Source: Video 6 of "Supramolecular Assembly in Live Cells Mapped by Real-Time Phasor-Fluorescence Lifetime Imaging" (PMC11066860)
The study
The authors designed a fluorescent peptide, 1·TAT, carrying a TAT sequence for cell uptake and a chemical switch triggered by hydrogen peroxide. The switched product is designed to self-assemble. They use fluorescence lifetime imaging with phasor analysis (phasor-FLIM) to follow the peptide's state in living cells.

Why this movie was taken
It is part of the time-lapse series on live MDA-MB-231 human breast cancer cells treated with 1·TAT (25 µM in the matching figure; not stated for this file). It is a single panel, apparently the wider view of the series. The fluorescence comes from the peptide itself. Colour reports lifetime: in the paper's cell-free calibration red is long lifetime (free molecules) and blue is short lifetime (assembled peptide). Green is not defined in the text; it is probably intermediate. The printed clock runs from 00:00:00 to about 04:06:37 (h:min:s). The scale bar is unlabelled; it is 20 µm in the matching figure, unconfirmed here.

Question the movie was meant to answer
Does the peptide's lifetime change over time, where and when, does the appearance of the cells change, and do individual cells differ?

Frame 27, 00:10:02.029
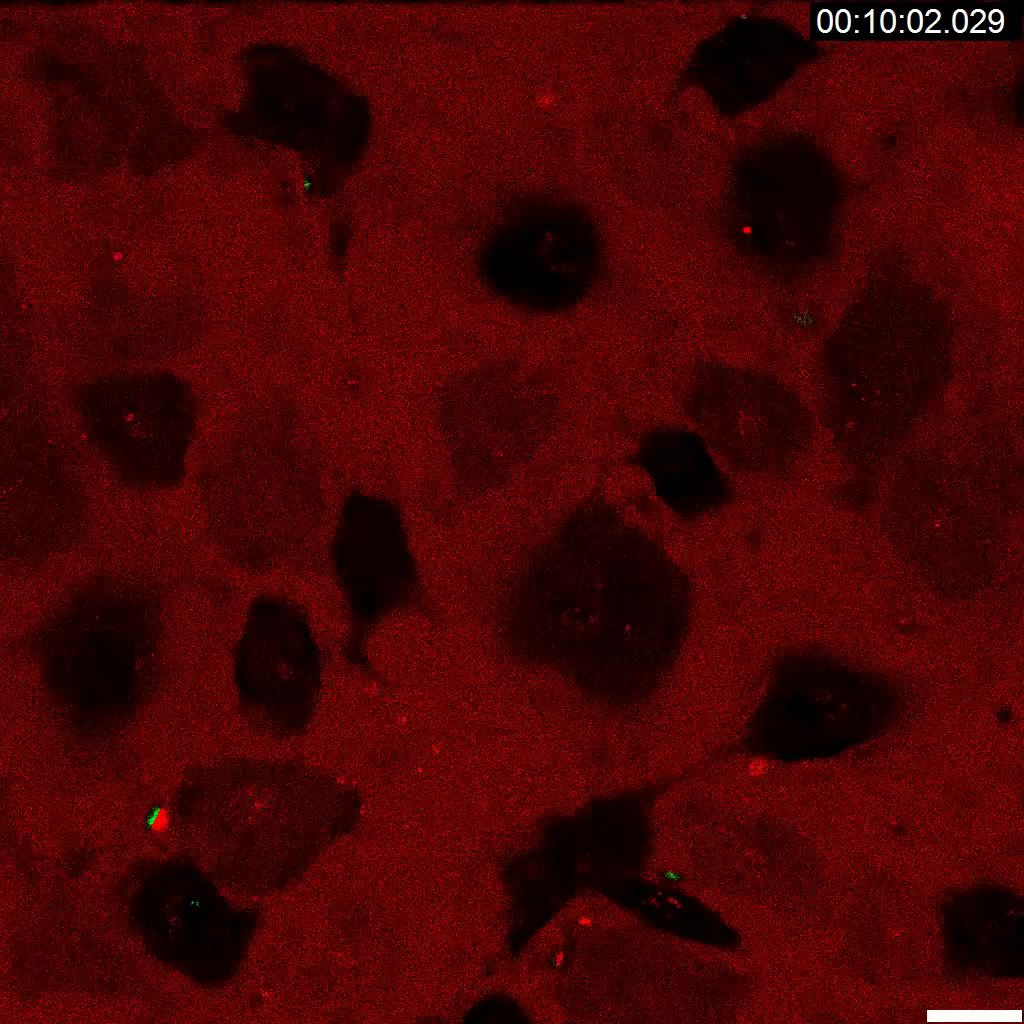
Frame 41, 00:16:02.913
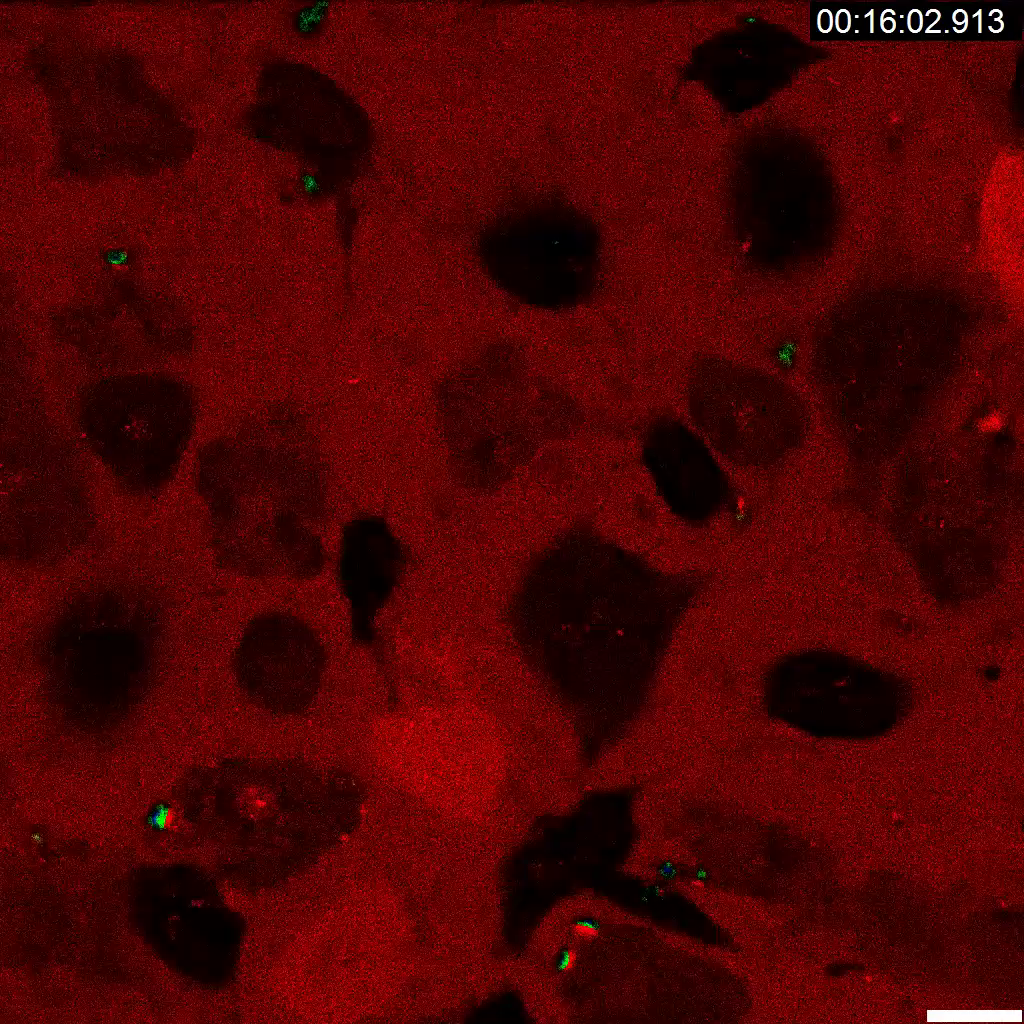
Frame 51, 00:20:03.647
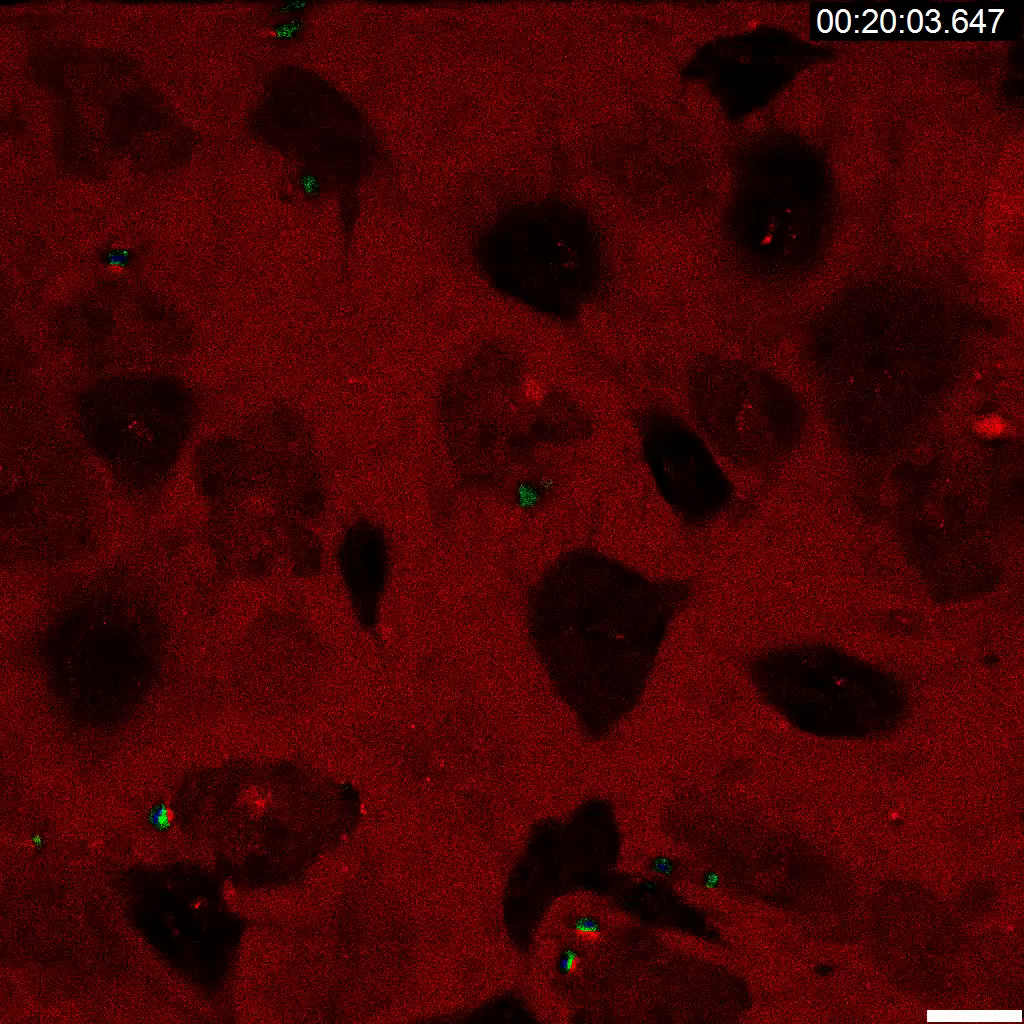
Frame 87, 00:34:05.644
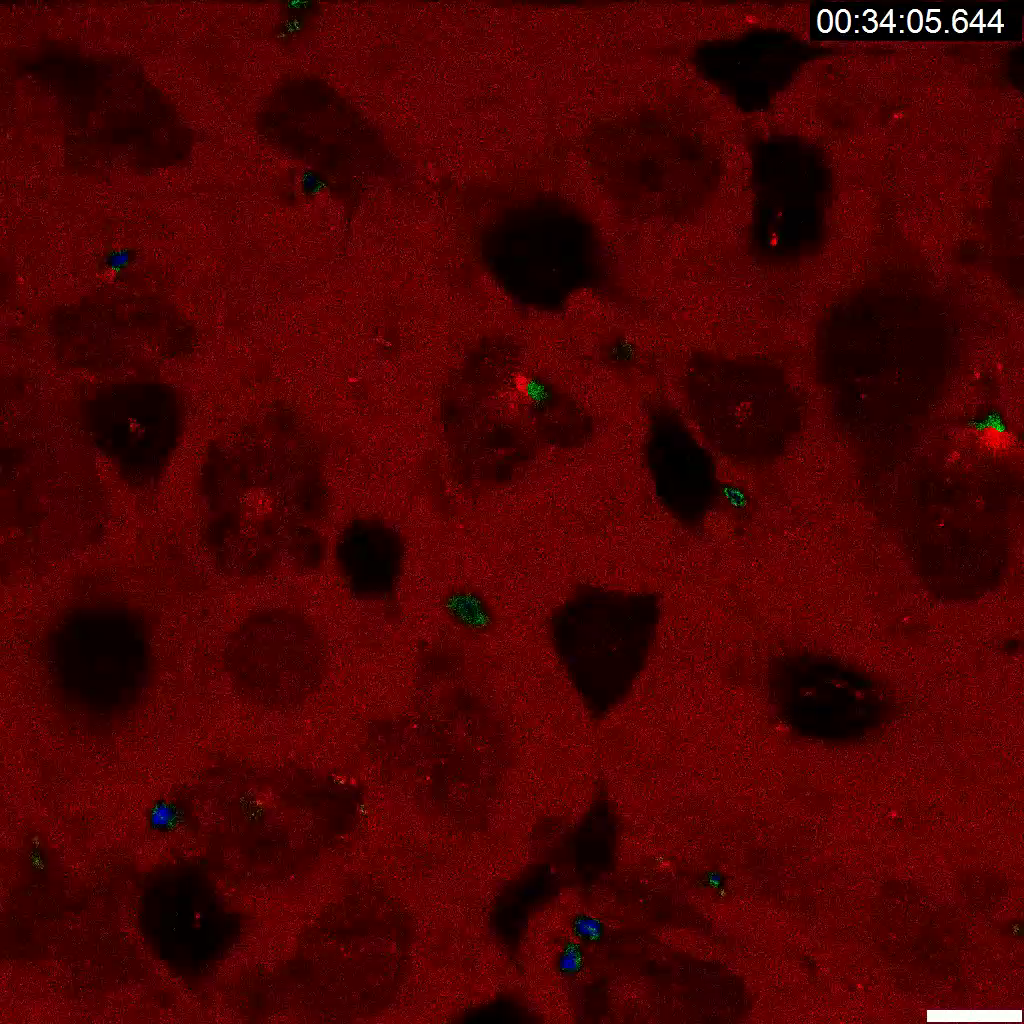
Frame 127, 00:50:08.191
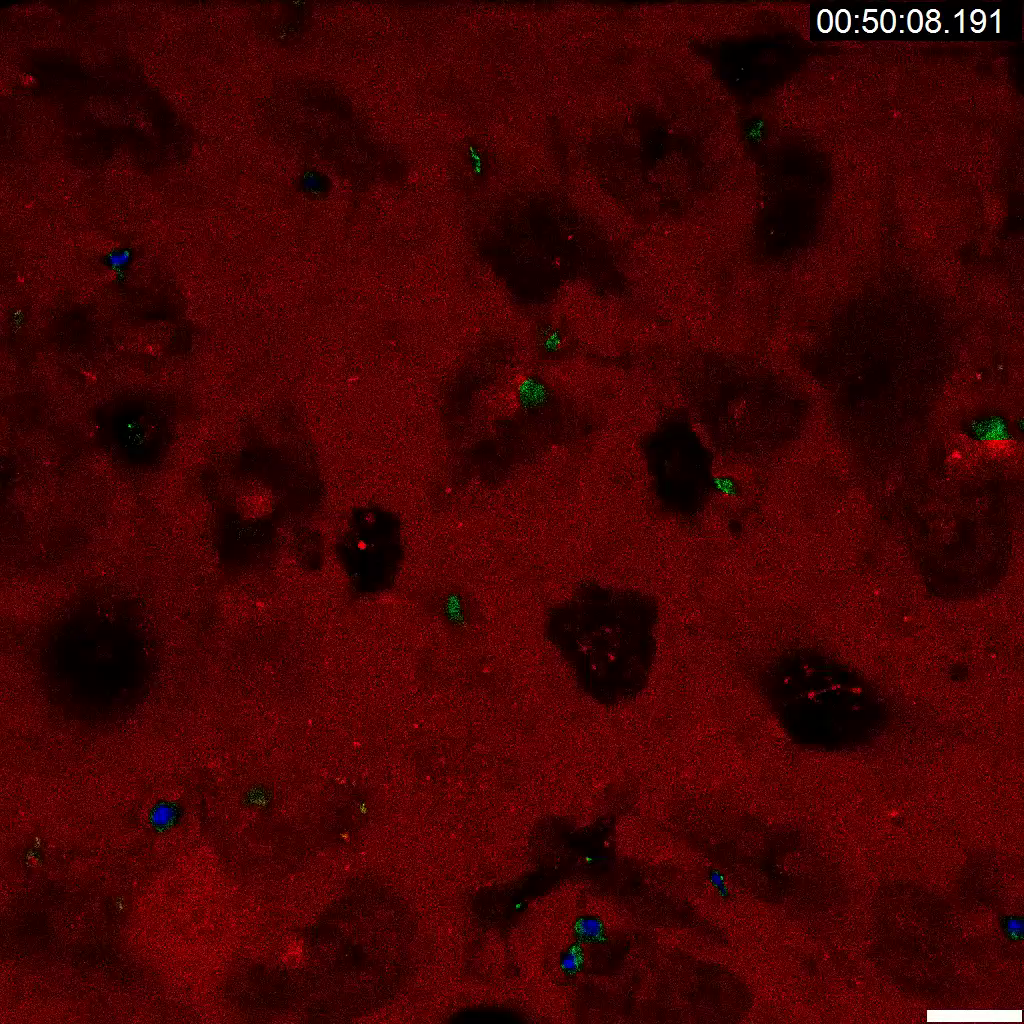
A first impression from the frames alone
The first lifetime shortening is at cell borders, not inside intact cells. Frames: border deposits start long-lifetime, become layered by about 10-16 min and have mostly short-lifetime cores by 34 min. At those times dark cells hold at most a few tiny puncta and filled cells still read long. Background: the switch was designed to respond to hydrogen peroxide, which I would expect to act mainly inside cells. Inference: cell surfaces, matrix, released contents or debris may concentrate cationic peptide and start assembly, or membrane-derived or leaked peroxide may trigger it locally. A probe meant to report intracellular state may therefore report surface or debris nucleation first.

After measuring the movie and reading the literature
Peptide clumps mature first beside flooded cells
In one recording, four of four chosen peptide clumps at cell edges went from the 'free' to the 'assembled' fluorescence signal within about 16-24 minutes of the start while peptide-excluding cells showed no assembled signal; whether the clumps lie outside the cells, and why they form there, is untested.

Where does a peptide built to assemble inside cells first show its assembled-state lifetime? In this one recording, the clearest early change is at cell borders, but no test here shows that these borders are outside the cell or why the change happens.

I followed four deposits beside three cells, those the reader named. All four turned from red to green to blue in place: red at 6-10 min, green at 8-16 min, blue at 16-24 min, and blue exceeded green in all four at 34 min. Cells that exclude peptide showed no blue and at most 10 green pixels from 2 to 48 min. That measure later finds green inside dark cells, but hardly ever blue, so its blue null is weak. Three exceptions limit the reader's wording: green puncta lie in dark cells at t=0 and 6-12 min; green bodies lie on or beside filled cells from about 30 min; and three other sizeable bodies stay green to 48 min.

Before 26 min the red part faces the neighbouring cell in four of four deposits; the order later blurs or reverses at some ticks. The neighbour fills with peptide about 2 min before its deposit in three of three chosen cells, although a focus change makes the first less secure, and two other early bodies abut dark cells. Filling is therefore not shown to be necessary. Pile-up is unlikely, because deposit A dims as it turns blue. Brightfield places that deposit at the end of a retracting, granule-lined outline.

The paper arrows this deposit. It describes extrusion of clusters from dying cells, with death signs before enlargement, and its electron microscopy at 1 h supports assembly in vesicles. That is too late to order events at 6-24 min. Its chemistry raises a difficulty: product is plotted at zero until about 20 min with 1 mM peroxide, and cell-free assemblies need about 3 h. The traces do show a small peak near the product's position earlier, and the solvent differed, so this is a guide, not proof.

My inference is condensation on residue of permeabilised cells. Nuclear dye in similar bodies fits, crosstalk not excluded. Against it stand the lysate control, possibly with detergent, and the TAT-bearing control without deposits.

Assembly around cells is known for another switchable peptide, and membrane damage for such carriers. What remains new is the sequence in four deposits and its timing mismatch: a caution, not proof of extracellular assembly.

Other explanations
1. Authors' account: assembly in endosomes, then extrusion as the cell contracts (25%). For: EM at 1 h shows fibre spheres in vesicles and at the contracted edge (Fig 3B-I, S51). Against: 4 of 4 chosen deposits go from red to blue in place, and no blue is found in dark cells to 48 min. But the blue null is weakly validated, part-filled cells were not covered, and out-of-plane vesicles could be missed. My threshold count of zero inside cell A in Video 2 is no evidence: it also reads zero later, when weak green specks are visible there.

2. Local peroxide released at damaged edges converts and concentrates the peptide (15%). For: cell-facing red. Against: conversion looks too slow even at 1 mM. Untested.

3. Surface or debris binding without prior cell damage (15%). For: two early bodies abut dark cells. Against: filling first in 3 of 3 chosen cells; 3·TAT makes no such bodies, though with another fluorophore.

4. Display artefact: pile-up, phasor thresholds or channel shift (5%). Against: deposit A dims as it turns blue, with no saturated px from 24 min; B1 and B2 are polarised along different image axes in the same frames. Not fully excluded, because colours are thresholded and out-of-window photons discarded.

Quenching by bound residue without assembly is a variant of the leading reading and cannot be separated here.

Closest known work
Nearest: PMC11066860 (source, opened). Same deposits, arrowed; peripheral clusters explained by extrusion. Left as new: the order in four deposits (red to blue in place, red facing the cell), filling first in three cells, and the timing mismatch.

PMC4839576 (opened at passages): a D-peptide switched by ectophosphatases forms nanofibre nets around cancer cells within 2 h. Same: assembly outside cells by a switchable peptide. Differs: designed phosphatase trigger, nets, no lifetime, no TAT.

PMC11371239 (opened at passages; abstract): cell-penetrating peptide delivery is tied to irreparable membrane damage. Differs: no border deposits in what I read.

Abstract only: PMC8943082, a hydrophobic arginine-rich peptide stays mainly on plasma membranes; PMC5335923, TAT quantum dots aggregate on the cell surface. Neither abstract mentions lifetime.

Recalled, not found by search (a lead only): 'nucleation zones' of cationic peptides at membranes when the cytosol floods.

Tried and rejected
Pile-up: unlikely, deposit A dims as it turns blue. Fixed channel shift: unlikely, B1 and B2 differ in direction. Repeated frames: present, one frame per tick used. Dark-cell mask blind to signal: rejected for green (finds it later), not for blue. Video 5 as replicate: rejected, same recording. Strict 'first shortening': rejected, green punctum in a dark cell at t=0. Filling as a general requirement: not upheld, two early bodies abut dark cells. Video 2 zero count inside cell A: discarded, no positive control.

